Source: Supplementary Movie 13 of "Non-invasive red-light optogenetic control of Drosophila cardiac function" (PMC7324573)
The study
The authors express light-sensitive opsins in the Drosophila heart (24B-GAL4 driver), shine red light (617 nm LED) on intact animals, and image the heart at the same time by optical coherence microscopy (OCM), which is label-free and uses near-infrared light.

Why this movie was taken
It belongs to a series in which early pupae expressing NpHR (halorhodopsin, an opsin widely used to inhibit neurons) receive one continuous red-light illumination of 1, 2, 5, 10 or 20 s, after about 5 s of rest, in a 60 s recording. Here the illumination is 5 s; the printed "5 s" appears to be this duration, not a clock. Top: OCM cross-section in greyscale (brighter means more back-reflected light); scale bars 20 µm; no structure is labelled. Bottom: a plot drawn as the movie runs, "Dimension-Z (µm)" against time (0-60 s). The black trace is presumably heart size along the depth axis, the red line the light being on or off, and the red star the current time point. The exact interval between movie frames is not stated.

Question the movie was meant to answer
Does the heart's beating (size, rate, regularity) differ before, during and after the light, and if so, when and how?

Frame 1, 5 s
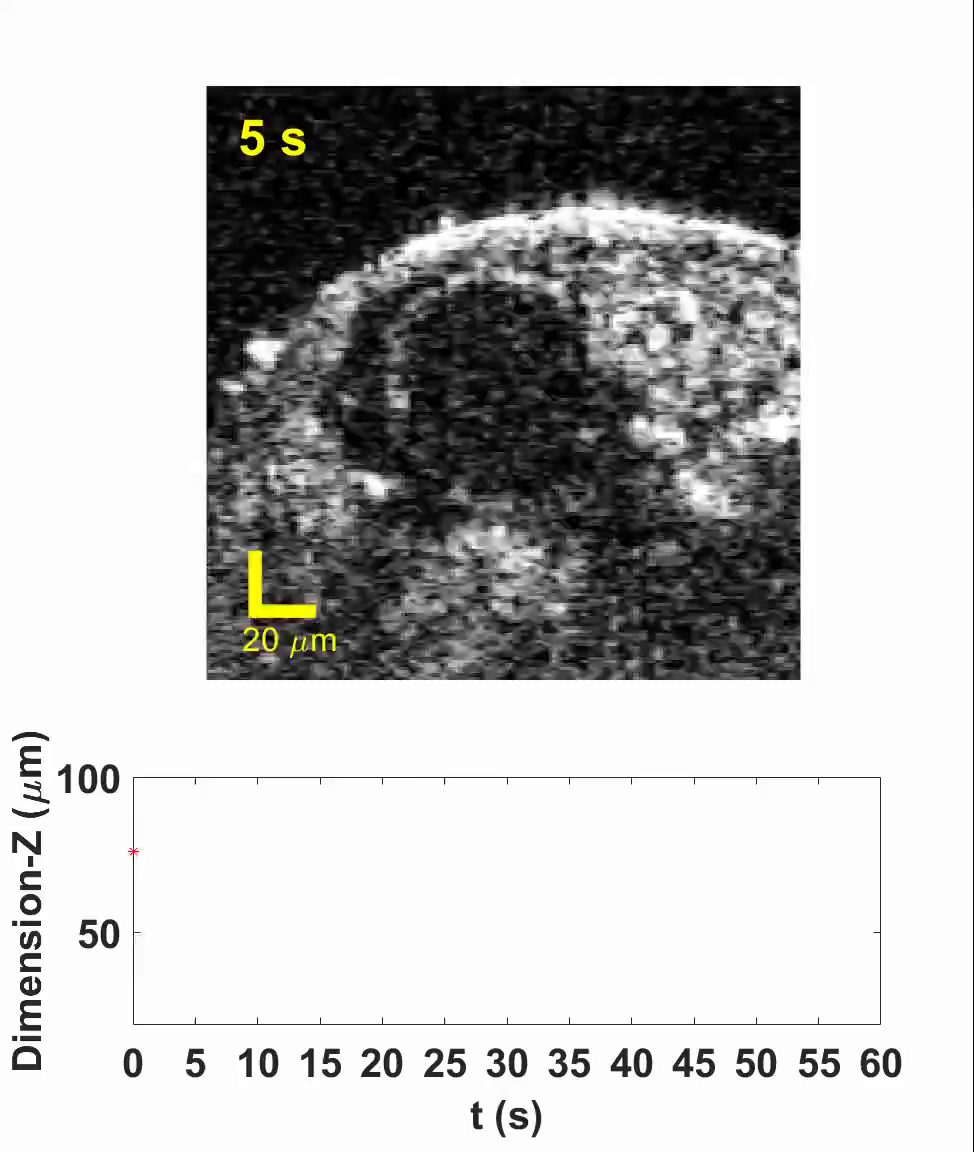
The heart of this early pupa is a muscular tube just under the dorsal body wall, cut across here. Its thin wall of cardiomyocytes encloses hemolymph, which reflects little and so leaves the lumen dark. The narrow dark gap along one flank is probably hemolymph-filled pericardial space, and the bright granular tissue on the other side is probably fat body.

The fly heartbeat is known to be myogenic. Pacemaker depolarization spreads from cell to cell, calcium enters, the myofibrils shorten and the tube narrows; repolarization lets it refill through valved openings called ostia. 24B-GAL4 drives expression in muscle, including the heart, so NpHR should sit in the cardiomyocyte membrane. Red light makes it pump chloride inward, hyperpolarizing the cell. If this keeps the membrane below threshold, beating should slow or stop with the heart relaxed, then return once pumping ends. The 5 s pulse tests that and how quickly rhythm recovers.

The recording is at time zero, before the planned light. The lumen is wide open and the plot's marker reads about 75 µm in depth, suggesting a filled, relaxed heart near diastole. One frame cannot establish that phase, or the rate and regularity of the beat.

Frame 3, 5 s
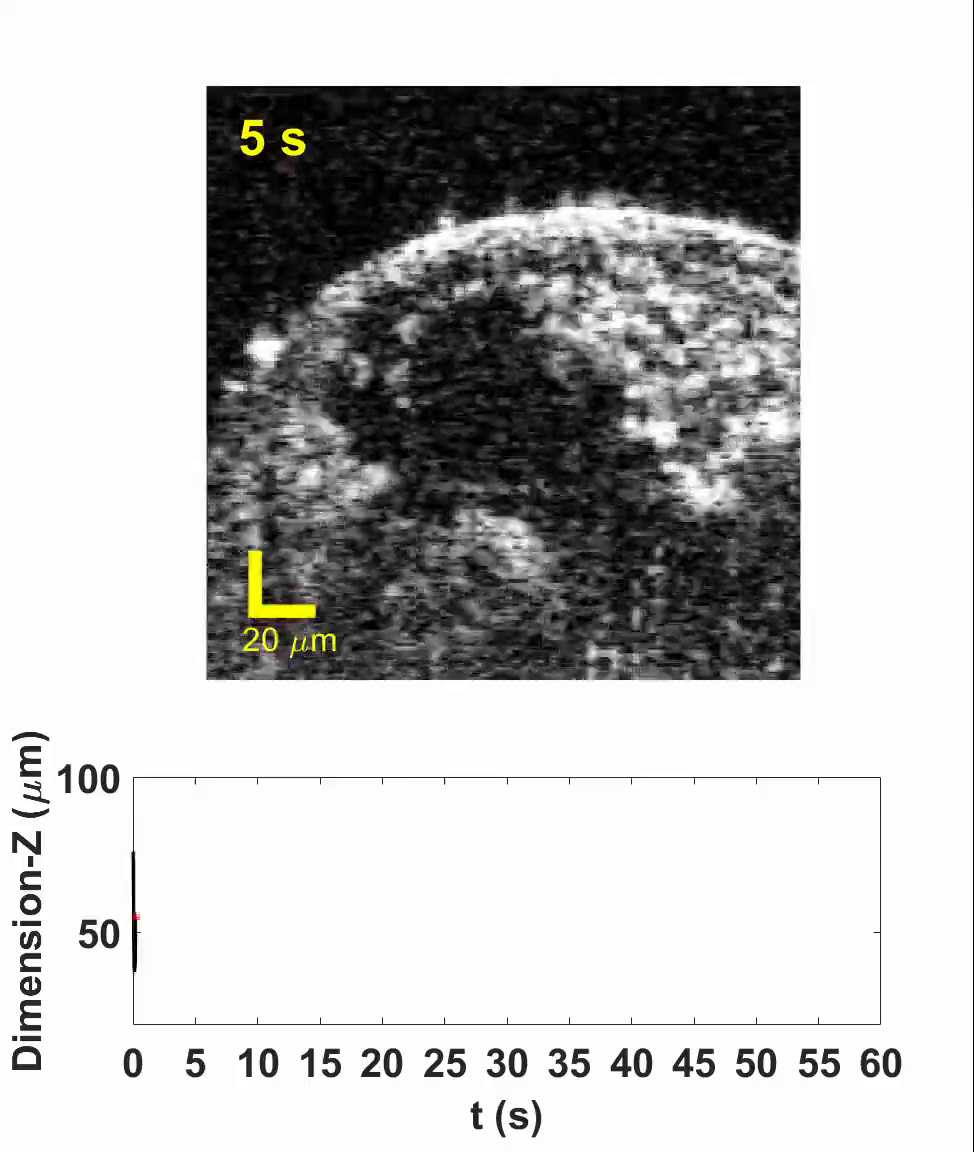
The heart has contracted and is now probably refilling, all within the first few tenths of a second. The trace falls from about 75 µm to just under 40 µm, and the marker has come back to about 55 µm. The tube therefore lost roughly half its depth, which supports the earlier reading that it started near diastole.

Underneath, calcium entry probably drove the cardiomyocytes' myofibrils to shorten around the lumen and push hemolymph along the tube. As calcium is cleared, the muscle relaxes, and elastic recoil and the suspending fibres probably help pull the tube open again. The neighbouring tissue, probably fat body, bulges toward the heart, and the smooth wall arch seen before is now broken and indistinct, so not all of the dark area need be lumen.

The light has not come on, so this is the unperturbed beat. NpHR is not yet tested, and one partial cycle gives no rate or regularity.

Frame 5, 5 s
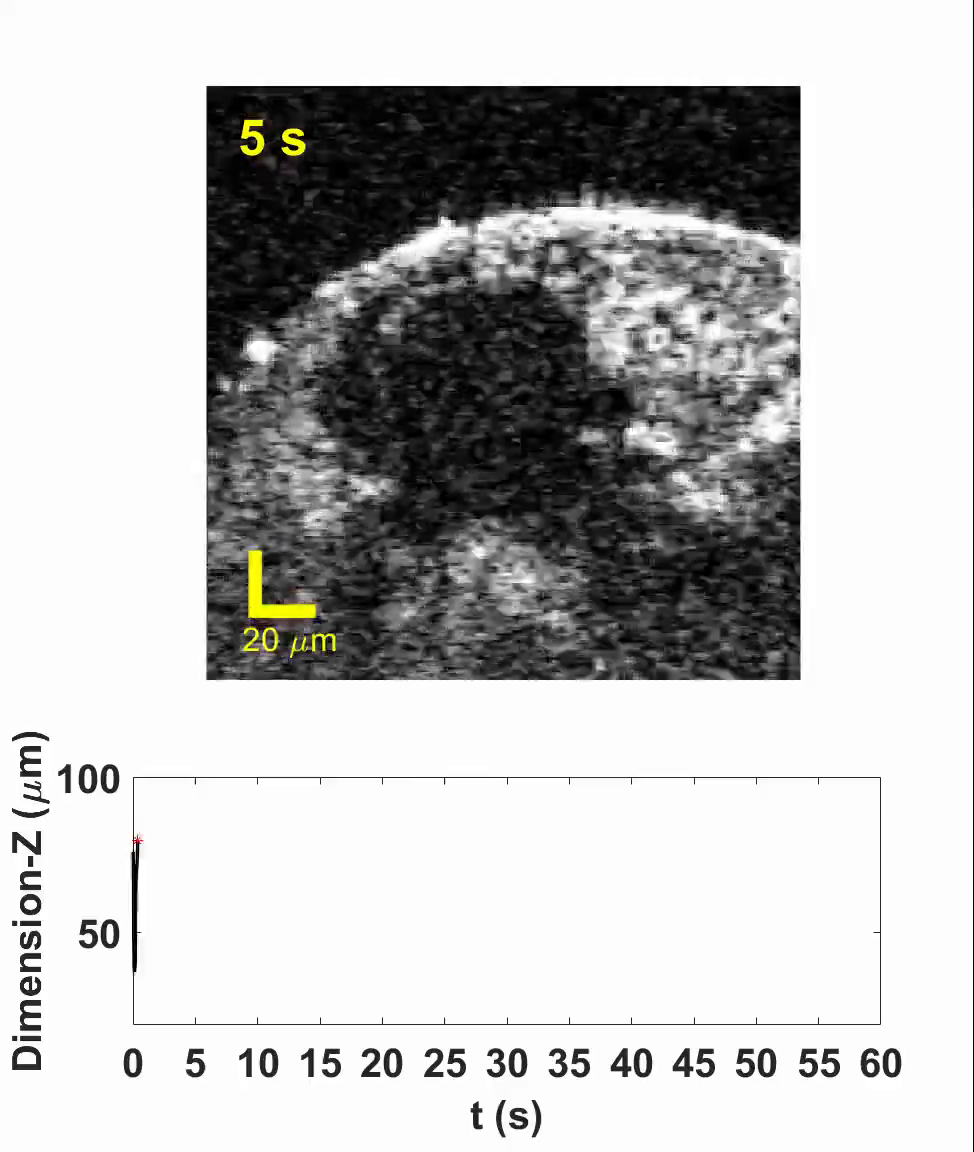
The heart has finished refilling and is back near its fully relaxed size. Its depth has risen from about 55 to about 80 µm, confirming that it was relaxing in the last frame. The lumen is now one broad, evenly dark space, and the bright fragments that broke up its flank have mostly gone or now lie near its edge. They were probably pieces of the moving wall, now pressed outward against neighbouring tissue.

Calcium has presumably been cleared from the cardiomyocytes, so their myofibrils let go and hemolymph, probably drawn in through the ostia, refills the tube. The depth slightly exceeds the 75 µm start, so the first frame was near, but not quite at, full diastole.

From the first frame, emptying and refilling took about 0.4 s, with refilling apparently slower than contraction. One cycle does not establish rate or regularity. The light is still off, so this strong beat belongs to the baseline.

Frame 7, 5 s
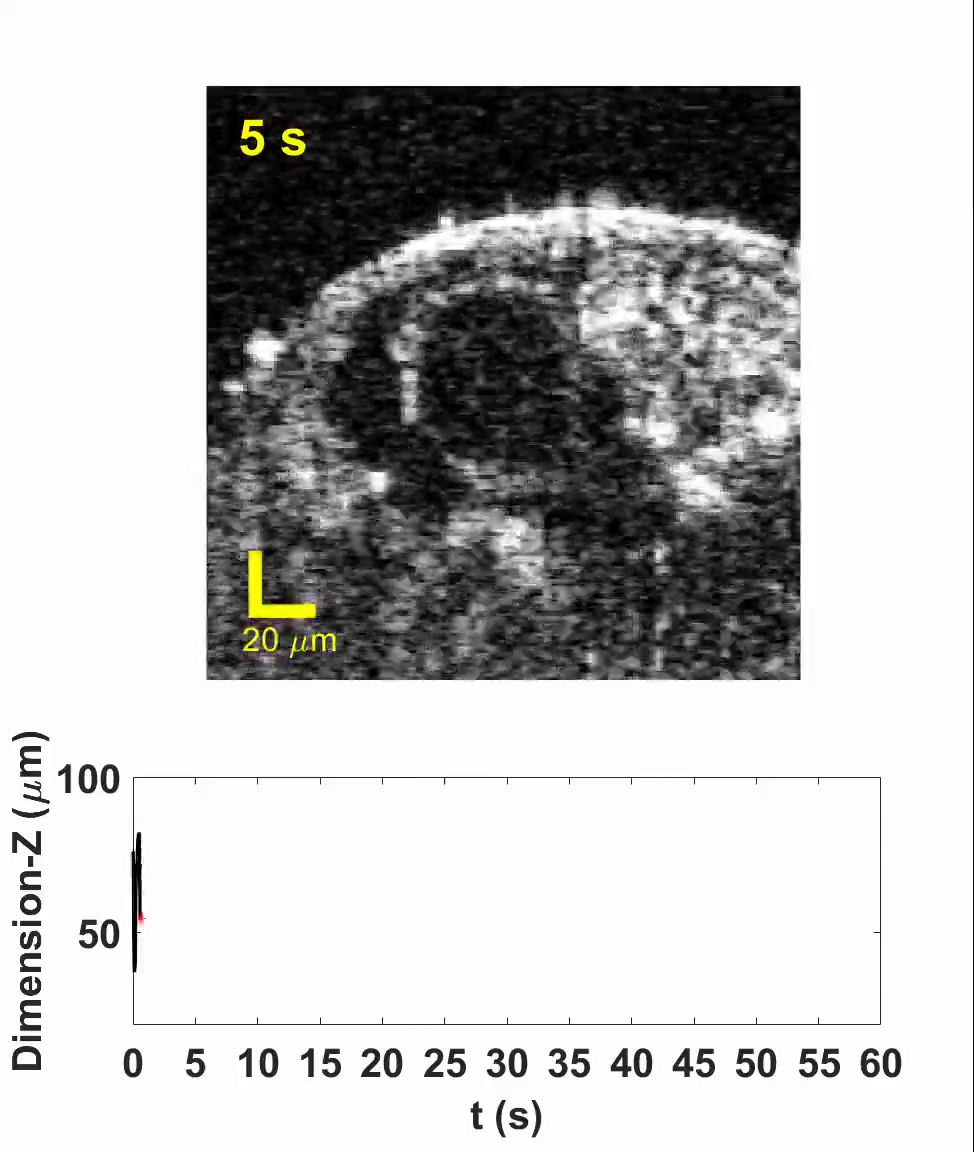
The heart has begun its second contraction. It topped out at about 82 µm and has already dropped to about 55 µm, roughly a third of its depth lost within 0.1 to 0.2 s. The marker sits at the bottom of this fall, so the squeeze may still be under way. A new wave of depolarization has presumably let calcium into the cardiomyocytes, shortening their myofibrils again.

The wall now stands out as a bright, thin segment along one flank, with a fainter arch beneath the dorsal body wall. It has pulled inward, reopening a dark gap on that flank that is probably pericardial hemolymph. This supports reading the earlier fragments as moving wall, and means only the space inside the segment is lumen.

The two contractions began about half a second apart, suggesting roughly two beats per second, though one interval cannot show regularity. The light is still off, so the heart restarted its cycle unprompted, as expected of a myogenic rhythm.

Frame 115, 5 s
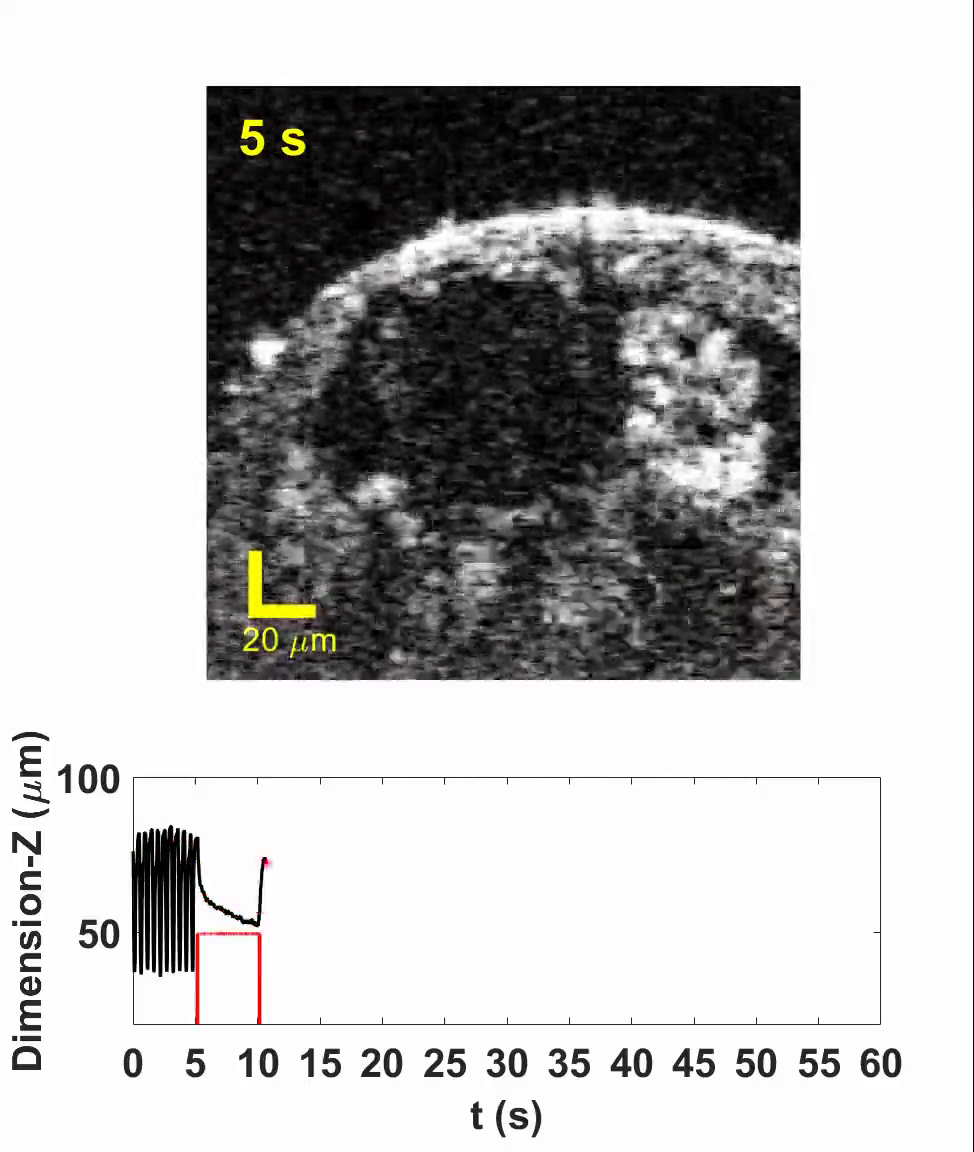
The heart stopped beating while the light was on and is now widening again, though no full beat has returned. Before the light it beat very regularly at about 1.9 per second, between roughly 37 and 84 µm. The light arrives at about 5 s, near full diastole, and no further beat follows, as expected if NpHR's chloride pumping holds the cardiomyocytes below threshold.

The arrested tube loses depth but does not look contracted. Depth falls quickly to about 65 µm and creeps to about 53 µm, because the ventral wall rises while the dorsal wall stays out against the body wall. The lumen first becomes wider from side to side than in diastole, then returns to about its diastolic width, and the wall stays thin, without the thick ring of systole. So the tall diastolic oval flattens, then slowly loses area. Diastole may need ventral pull from alary muscles, which 24B may also silence; in larvae, loss of alary muscles collapses the heart [PMC10822924]. Residual cardiomyocyte tension or loss of hemolymph could explain the slow creep.

Dark, probably hemolymph-filled, spaces open beneath the heart and around the neighbouring tissue, which draws away over several seconds. In larvae NpHR driven by 24B also hyperpolarizes body-wall muscle [PMC6789470], so wider muscle relaxation may contribute. Within about half a second of light-off, depth rebounds to about 74 µm without a preceding contraction, fitting restored outward pull. The slight dip since then could begin the first beat.

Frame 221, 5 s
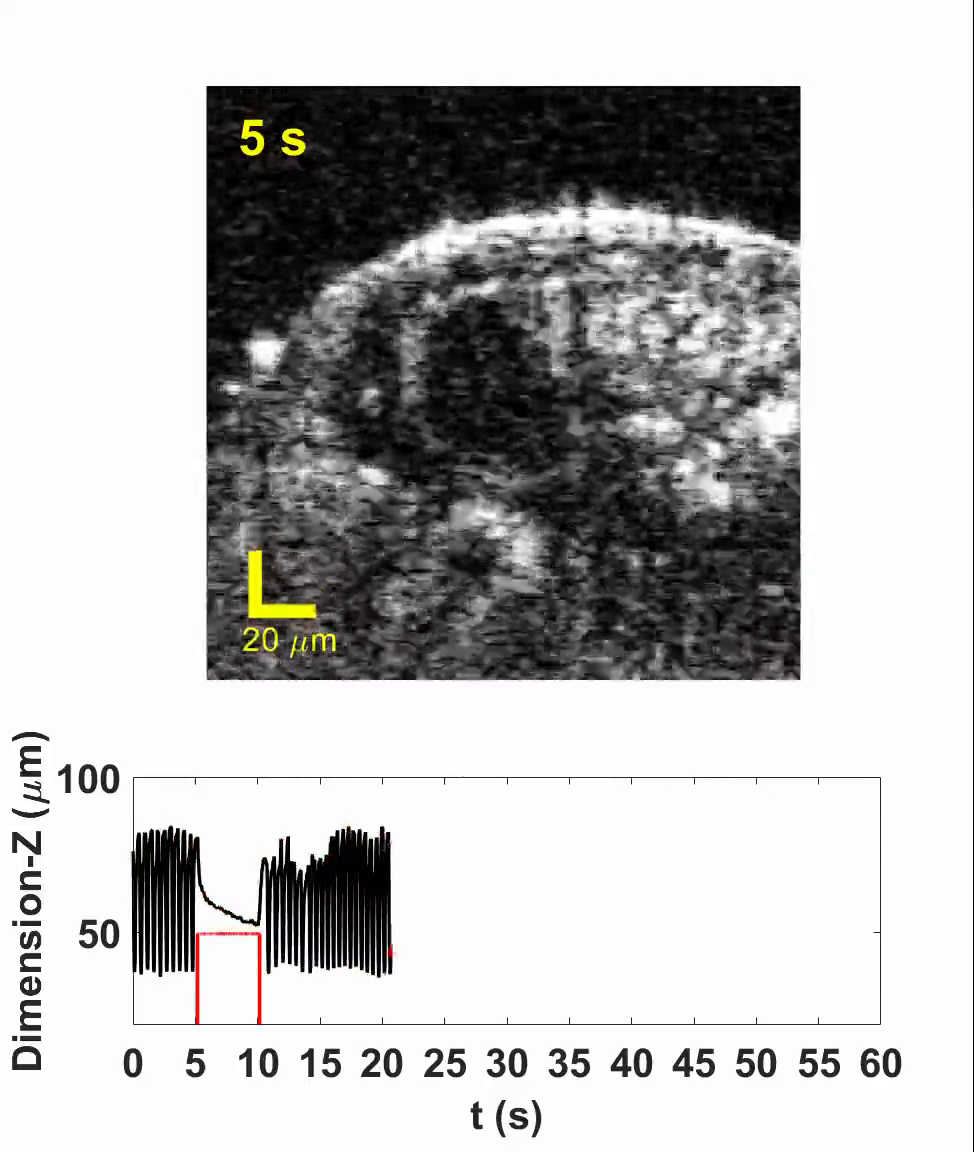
The heart restarted within a second of light-off and now beats faster than before the light. The slight dip in the last note did lead into the first contraction, to about 37 µm. Nearly full squeezes at once suggest that NpHR had withheld the trigger without damaging the contractile machinery.

The rate first lagged, with beats about 0.57 s apart until about 13 s. By about 15 s they had tightened to about 0.46 s, or 2.2 per second against 1.9 before the light, and they have stayed there. The pacemaker has thus overshot its resting rate. Chloride loaded into the cells could do this by leaving the membrane less negative once pumping stops; in brain slices halorhodopsin also leaves a surge of extracellular potassium [PMC10400552], another depolarizing influence. A reflex to the missed flow is possible too.

Filling recovered unevenly. Peak depth varied between about 68 and 80 µm until about 15.5 s, then returned to about 82 µm. It was poorest while the beats were slow, so shortened filling time is an unlikely cause; alary muscles regaining their pull gradually, or incomplete cardiomyocyte relaxation, could explain it.

The heart is now near systole at about 44 µm, its wall drawn in around a small lumen. The neighbouring tissue, probably fat body, spread back within about two seconds of light-off and closed the gap beside it, so its withdrawal during arrest was reversible.

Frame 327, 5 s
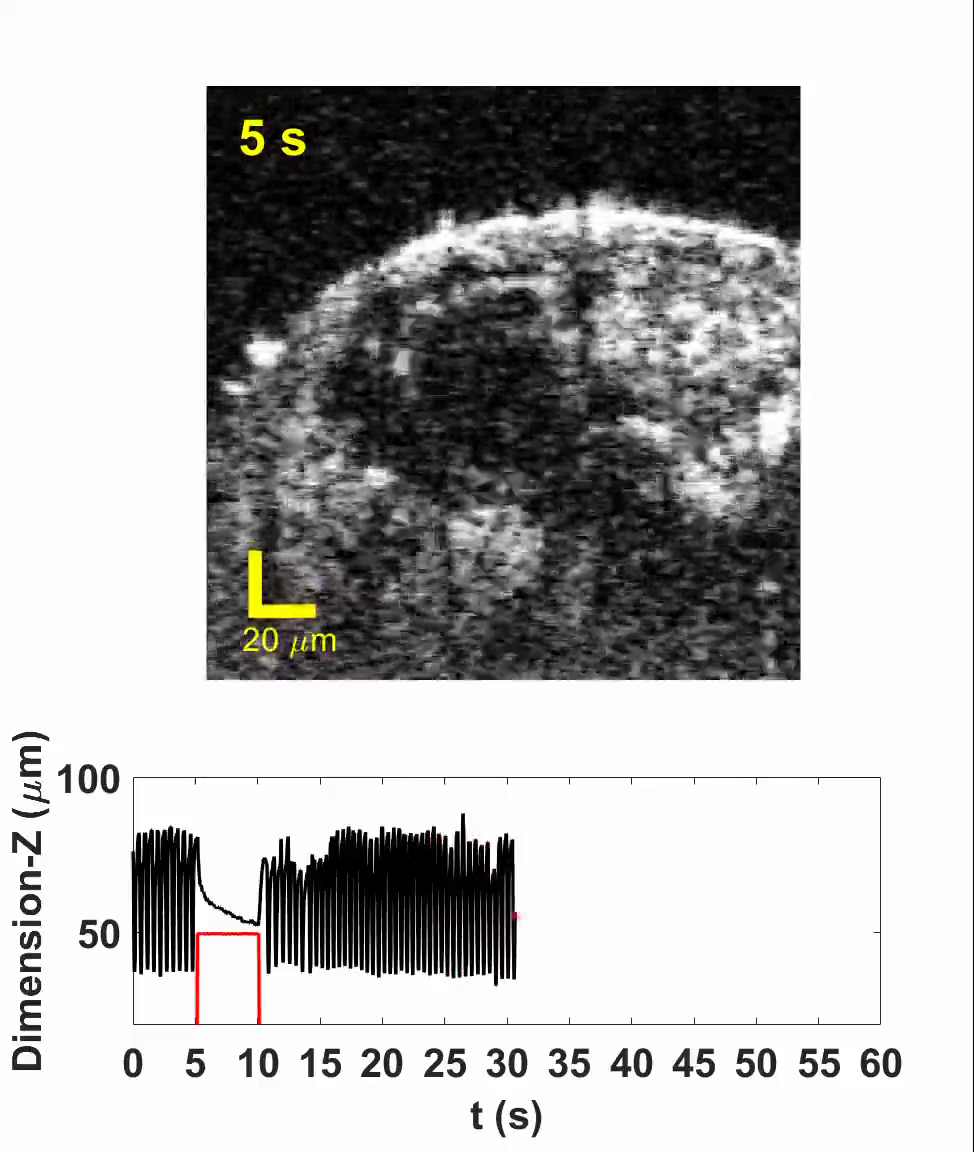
The heart has kept beating without another pause for 20 s after light-off, so NpHR's block of beating was fully reversible at this dose. Its overshoot is now easing: the rate has slipped from about 2.2 to about 2.05 per second, still above the pre-light 1.9. Such a gradual decline suits a slow after-effect in the pacemaking cells, such as ions redistributed during the light being restored, better than an abrupt switch. Squeezes empty the tube slightly more, to about 35 µm rather than 37-38 µm, so the cardiomyocytes still shorten strongly.

Filling is less steady. Peak depth stayed mostly near 80-84 µm until about 25 s, then one beat reached about 88 µm, several fell short, one down to about 70 µm, and the latest returned to about 80 µm. This uneven filling does not track the smooth change in rate, so it may have another cause: spontaneous changes in venous return or alary-muscle pull are possible, as is uncertain edge tracking. It also makes it less certain that the early uneven filling came from the light, though that episode followed the arrest directly.

The heart is now at about 55 µm in mid-beat, with its wall drawn partly in around the lumen.

